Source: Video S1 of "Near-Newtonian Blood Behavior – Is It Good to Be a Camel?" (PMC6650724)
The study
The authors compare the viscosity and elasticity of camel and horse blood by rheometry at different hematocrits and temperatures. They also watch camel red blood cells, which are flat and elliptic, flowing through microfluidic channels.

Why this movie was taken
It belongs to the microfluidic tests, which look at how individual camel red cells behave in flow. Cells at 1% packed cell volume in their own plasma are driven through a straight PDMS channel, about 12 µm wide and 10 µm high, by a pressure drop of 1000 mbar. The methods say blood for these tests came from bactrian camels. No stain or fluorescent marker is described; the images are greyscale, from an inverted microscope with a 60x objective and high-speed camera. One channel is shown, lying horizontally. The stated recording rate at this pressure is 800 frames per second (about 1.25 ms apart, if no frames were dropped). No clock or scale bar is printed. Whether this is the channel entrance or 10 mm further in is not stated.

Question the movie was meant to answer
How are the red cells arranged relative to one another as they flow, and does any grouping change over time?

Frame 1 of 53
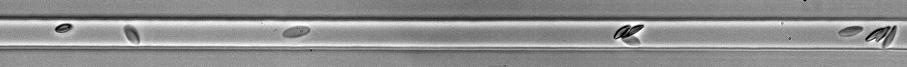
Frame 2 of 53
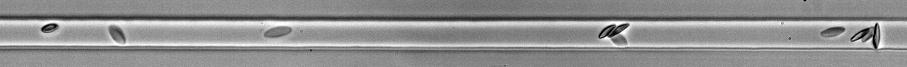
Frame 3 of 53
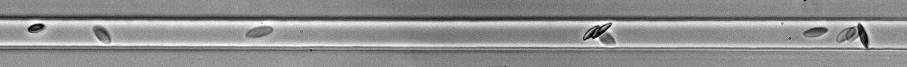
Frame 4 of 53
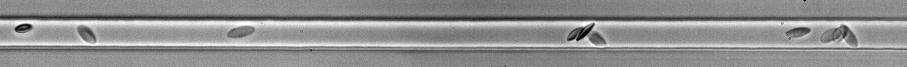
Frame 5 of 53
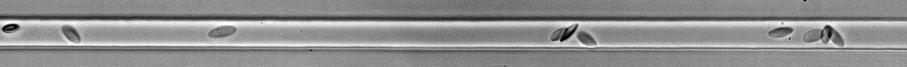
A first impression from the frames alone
Two motions coexist: fast tumbling at about 13-15 degrees per frame, and discs that hold an oblique tilt for tens of frames under similar flow. The near-wall disc keeps a tilt of roughly 35 degrees for about 28 frames. The overtaken rear disc leans over only about 1 degree per frame from frame 26 to 53. Two neighbouring singles swing through upright at more than ten times that rate (contact-sheet estimates). Both slow discs lie below mid-channel, where shear should be appreciable. A free rigid disc tilted at 35-45 degrees should turn quickly there, because Jeffery rotation is slow only near flow alignment. Tumbling fits the stiff-cell view, but a held tilt does not. Candidate causes are partial tank-treading of the membrane, confinement by walls, floor and roof, or a depth where in-plane shear is weak. The notes stress rigid tumbling and do not explain the discs that fail to tumble.

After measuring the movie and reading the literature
One camel cell near a wall tumbles late
One of nine tracked camel red cells travelled beside the channel wall at a nearly fixed tilt for 24 frames, then flipped within about three frames and sped up; hindrance by the walls is the likeliest cause, but it is untested, and shorter pauses in other cells fit ordinary rigid tumbling.

The tests that would settle the cause - depth imaging, a simulation with walls, fixed cells, membrane markers - could not be run. What follows separates what is seen from what is inferred.

Camel red cells are stiff, flat ellipses, and the source paper expects little membrane motion and various kinds of tumbling. The first reader saw some discs hold an oblique tilt while others spin. I tracked nine cells. Only one holds such a tilt for 20 frames or more; three hold one for at least 10.

The long holder lies beside the lower wall. Its axis stays between -27 and -33 degrees, at a steady 11 px/frame, from frame 6 to 28. The reader stopped too early: at frames 29-31 the cell slows, turns edge-on and dark, and then travels at about 16-18 px/frame farther from the wall while swinging towards the flow. The hold is a delay, not a permanent mode.

The other cases are ordinary or weaker. The trailing disc waits, turns, then waits. The leading single is close to flow alignment. One 'fast tumbler' is turning in depth, so its projected angle races; the other later pauses for 10 frames itself, away from the side walls. So the two motions are probably phases of one rigid motion in most cells.

The reader's argument assumed that shear in the image plane governs turning. A duct estimate makes the unseen depth shear 2-6 times larger. At that estimated shear a free disc of plausible thickness could not dwell longer than 5-9 frames. But the well-fitted tracks prefer about half that shear or less, and at 0.6/frame or below the hold alone fits a free rigid disc to 4 degrees. That goes against needing a wall. In favour, no constant-shear free orbit reproduced the hold together with the flip, though the shear changes as the cell leaves.

My best account, about even odds, is rotation hindered by nearby surfaces, then release. A lucky free orbit at low effective shear is the main rival. Tank-treading is unlikely given the watery plasma, stiff camelid membrane and whole-body flip, but untested.

The paper uses the movie only for cluster instability, and Figure 6 plots no orientation. The nearest paper opened, a review of non-spherical particles, states that free-rotation theory holds only far from walls. What is left is a single example in a camel cell.

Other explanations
1. Free rigid Jeffery dwell at an effective shear well below the duct estimate (about 33%). For: the calibration above; hold alone fitted to 3-4 deg at 0.2-0.6/frame; at 0.4-0.7/frame a disc of half-thickness 1.8 px can dwell 23-38 frames. Against: only 0.07% (0.7/frame) to 1.1% (0.4/frame) of starting orientations dwell that long; E is the slowest cell and should feel high shear; the flip is not reproduced by the same orbit.
2. Membrane tank-treading (about 7%). For: a held tilt is its usual sign (human cells in viscous medium). Against: E flips as a body; camel plasma is near water in viscosity, haemoglobin concentration is high, and the source predicts low membrane motion; camelid cells have reduced deformability. No marker, so untested.
3. Neighbour effects (about 6%). For: E leaves a cluster in frames 1-4, and F and G are approaching near the time of the flip. Against: the hold lasts some 20 frames after separation. Not tested.
4. Drag or brief adhesion on PDMS (about 3%). For: constant edge position. Against: steady speed of about 11 px/frame.
5. Image artefact (about 1%). Against: no repeated frames; E is an isolated, stable blob after frame 5.

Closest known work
Nearest opened: PMC8000912 (review of non-spherical particles in microchannels). Same: Jeffery orbits with slow phase near alignment; theory holds only far from walls; confinement matters. Differs: no red cells and no hold-then-flip at a duct wall in the passages read. What is left as new: one example of such a sequence in a camel red cell.
PMC6650724 (opened, source): same movie; predicts mixed motions and low membrane motion; no orientation measured.
PMC8767062 (opened): human red cells, rigid-like flip-flopping and rolling versus tank-treading at quasi-constant angle; viscous medium, wide chamber.
PMC9926112 (opened): stiff, flat elliptic alpaca cells; no flow dynamics in the passages read.
PMC6527678 (opened): wall-forced tumbling of sperm in pinched flow; different cell and geometry.
PMC5869621 (abstract only): nanorods near a boundary.
Altered flipping of platelet-like discs near walls is recalled from memory; searches did not find a matching paper, so it is a lead only and may well make this known.

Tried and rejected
- In-plane-only Jeffery reading: rejected; depth shear is estimated to dominate and F foreshortens.
- 'Two separate motions': weakened; G shows both a fast swing and a 10-frame hold, which one rigid model allows.
- Free Jeffery fit of E at duct shear 1.5-1.9: fails. An earlier random search at 1.0/frame gave residual 10.8 using an implausibly thin disc; with half-thickness 1.8-2.6 px it is 29.
- Model fit quality: several a check shear values sat at bounds, so a check refitted over a wide range. E after its flip fits best at the lowest shear scanned (0.2), so it calibrates poorly. F 1-17 fits only to about 8 deg.
- H2: 7 deg rms at best, at 0.2-0.4/frame, well below its duct estimate of 1.0-2.0; it is the second cell, after E, that turns more slowly than its estimated shear allows.
- Merged blobs in frames 21-26 and E in frames 1-5 left out.
- Fluid inertia: rough particle Reynolds number 0.04 (my estimate), too low for the high-Re steady states in a check.

